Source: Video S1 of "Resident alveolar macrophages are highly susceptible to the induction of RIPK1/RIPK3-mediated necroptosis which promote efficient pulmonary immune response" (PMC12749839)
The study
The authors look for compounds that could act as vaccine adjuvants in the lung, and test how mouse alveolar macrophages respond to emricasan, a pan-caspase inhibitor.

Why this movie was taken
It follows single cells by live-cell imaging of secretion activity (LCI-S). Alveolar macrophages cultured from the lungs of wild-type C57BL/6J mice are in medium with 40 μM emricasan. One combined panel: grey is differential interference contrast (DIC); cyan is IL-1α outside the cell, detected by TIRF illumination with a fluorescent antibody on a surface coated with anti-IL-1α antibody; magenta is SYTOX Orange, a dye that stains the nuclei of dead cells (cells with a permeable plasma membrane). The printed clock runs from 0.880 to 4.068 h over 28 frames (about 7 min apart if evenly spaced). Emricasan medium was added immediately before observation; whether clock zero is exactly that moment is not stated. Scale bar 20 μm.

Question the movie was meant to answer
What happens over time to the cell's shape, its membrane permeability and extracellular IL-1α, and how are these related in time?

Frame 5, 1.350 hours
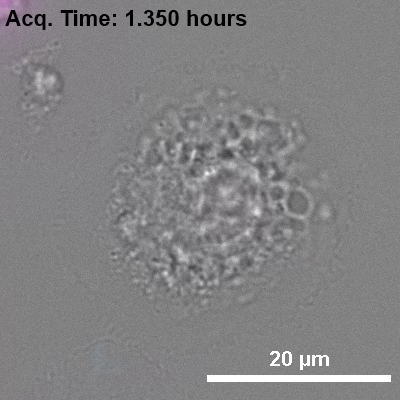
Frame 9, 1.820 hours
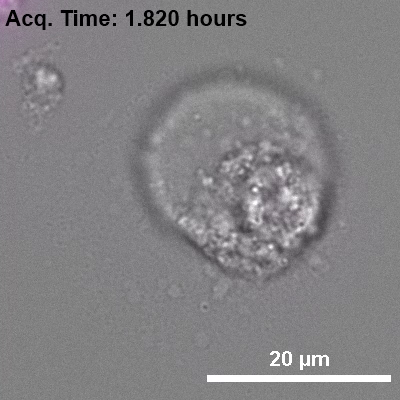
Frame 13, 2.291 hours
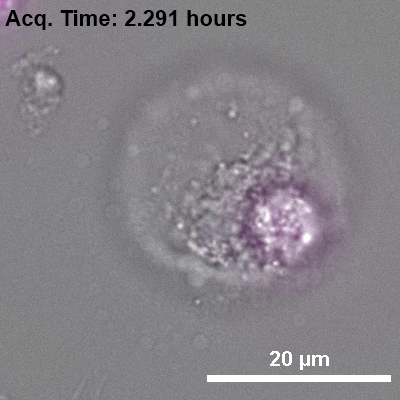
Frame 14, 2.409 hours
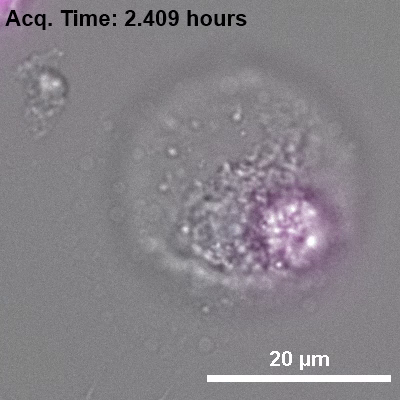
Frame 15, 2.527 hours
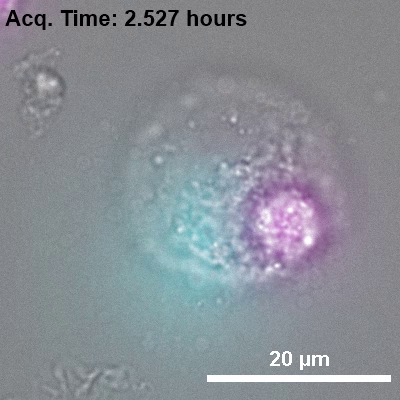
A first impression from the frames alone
Three-stage permeability ladder: swelling without dye, then dye without cytokine, then cytokine. Seen: a smooth envelope inflates from 1.467 h with no nuclear SYTOX rise, nuclear SYTOX is clear from 1.938 h, and strong IL-1α outside the cell appears only at 2.527 h. Inference: the barrier may fail in steps of size, first to ions and water, then to a small dye, then to a protein of roughly 17-31 kDa. The two plateaus, each about 30 min, suggest a lesion held at a limited size by its structure or by repair, then enlarged. Ballooning before dye could also come from cortex detachment alone, without ion entry.

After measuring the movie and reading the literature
Dying macrophage leaks dye, then bursts releasing cytokine
In the one dying lung macrophage filmed, a small dye leaked in for about half an hour while the cell still swelled, and then within one seven-minute interval most of the detected IL-1α appeared, dye entry sped up about threefold and the balloon shrank slightly.

This is one cell and one event. Sizing lesions needs dextrans, ion indicators, faster frames and mutants, none of which is available, so the proposed ladder of ions, then dye, then protein is untested.

What is seen is simpler. A macrophage in emricasan rounds into a smooth balloon at 1.467 h. Its nucleus takes up SYTOX clearly from 1.938 h. IL-1α jumps at 2.527 h to about 72% of its final displayed rise within one 7-min interval. The order is confirmed.

The plateaus are not. Dye climbs steadily and the balloon widens from about 11.8 to 15.0 µm radius between frames 9 and 14, although growth slows at the end. The earlier stages are not clean either: dim magenta accompanies the first swelling, and a faint IL-1α patch precedes the burst, including in the paper's own panel.

At the burst, two readouts independent of the IL-1α antibody change too. Dye entry accelerates about threefold after drift correction in all three disc sizes; raw red, which holds no cyan, agrees, though its smallest disc is a weak test at 2.4-4.3 SD. The balloon's outer rim shrinks by about 7% in 5 of 5 sectors, in the cyan-corrected image and in red alone. Focus and colour controls show no matching jump. A slow or insensitive cytokine assay alone would not do this.

The best reading, an inference, is that a limited leak allowed continued swelling until the membrane ruptured or its lesion abruptly enlarged. An accelerating accumulation of one kind of lesion, seen every 7 min, remains possible. Cortex detachment may explain the first ballooning. A late nuclear-envelope step could affect dye and IL-1α but would not readily shrink the outer balloon. Nothing here identifies MLKL, NINJ1 or repair at either step.

The source states the order and a later permeability increase causing IL-1α release, and shows this cell in Fig 2A. Figs S5 and S7 cannot resolve the lag, and the original-data file lists no imaging trace. Close work reports burst-like HMGB1 release with the same method, smooth rounding before dye entry in necroptotic macrophages, contraction after pyroptotic lysis and MLKL-driven osmotic rupture. The handed-over finding is therefore already in the source. What is left is a modest one-cell coincidence of dye acceleration, contraction and cytokine release.

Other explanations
(1) IL-1α threshold, capture delay or geometry under the balloon. For: faint early signal, off-centre cyan. Against as sole cause: coincident dye acceleration and contraction. About 0.15; it may still shorten the true lag.
(2) One class of lesion increasing in number, without a discrete step. For: dim early signals in both channels; 7-min sampling could make acceleration look abrupt; radius growth already slowing. Against: the departure from the earlier dye line (7.7-12.4 SD in B-G, but only 2.4-4.3 SD in the weakest raw-red test) and reversal of swelling in 5 of 5 sectors. About 0.2.
(3) Nuclear or chromatin retention, with the nuclear envelope failing second. For: HMGB1 leaves the nucleus as a separate step in L929 necroptosis (PMC6203740); it could raise SYTOX access too. Against: does not readily deflate the outer balloon; cyan peaks beside, not at, the nucleus. About 0.15.
(4) Cortex detachment without ion entry explains the first ballooning. Not excluded for frames 6-9. Later growth favours water entry but could include optical spreading of a rising balloon. About 0.3 for the first stage.
(5) Focus, drift, bleed-through or display rescale. Largely excluded by checks. About 0.03.

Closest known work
NEAREST: PMC12749839 (opened, source): same cell, same order, same idea of a later permeability increase. Left as new: the one-cell measurement that dye entry accelerates and the balloon contracts in the interval of the IL-1α burst.
PMC6203740 (opened): LCI-S in necroptotic L929; HMGB1 released outside in burst (about 7 min) or sustained (about 109 min) mode, CHMP4B maintaining the latter. Same method and burst; different cell and cargo; no balloon analysis in the passages read.
PMC6294780 (opened): necroptotic bone-marrow macrophages round up, smooth, before Sytox entry; pyroptotic macrophages swell, then contract after lysis. Same swelling-before-dye and contraction logic; here contraction comes about 35 min after dye entry starts.
PMC10657445 (opened): Ninj1 loss cuts LDH release but not SYTOX entry in secondary necrosis; reported not needed in necroptosis.
PMC12779560 (opened): SIGLEC12 mediates necroptotic rupture in human cells; without it cells stay ballooned.
PMC5752838 (opened, review): MLKL cation channels, osmotic swelling, explosive rupture, ESCRT repair.
PMC7705454, PMC6551822 (opened, reviews): slow osmotic necroptosis; speculative waves of DAMP release.
PMC4047367 (opened): necroptosis causes IL-1α release, population level.
PMC7200307, PMC10298923 (opened): background only.
PMC5034106: attempted, unavailable.

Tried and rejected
Circle fit of the balloon locked near its search limits (R about 146-148 px) and was discarded for radial profiles, drift-corrected sectors and a red-only repeat. Fading rim contrast in frames 9-14 as early protein loss: not used, since defocus explains it equally. Late SYTOX plateau: saturated. 'Plateaus': rejected, dye and radius ramp. Rescaling or bleed-through at frame 15: not supported. Fixed nuclear disc: repeated with drift correction and three sizes. The '13 SD' in my first report was wrong and is withdrawn. Green-only radii fail where cyan lies over the rim.

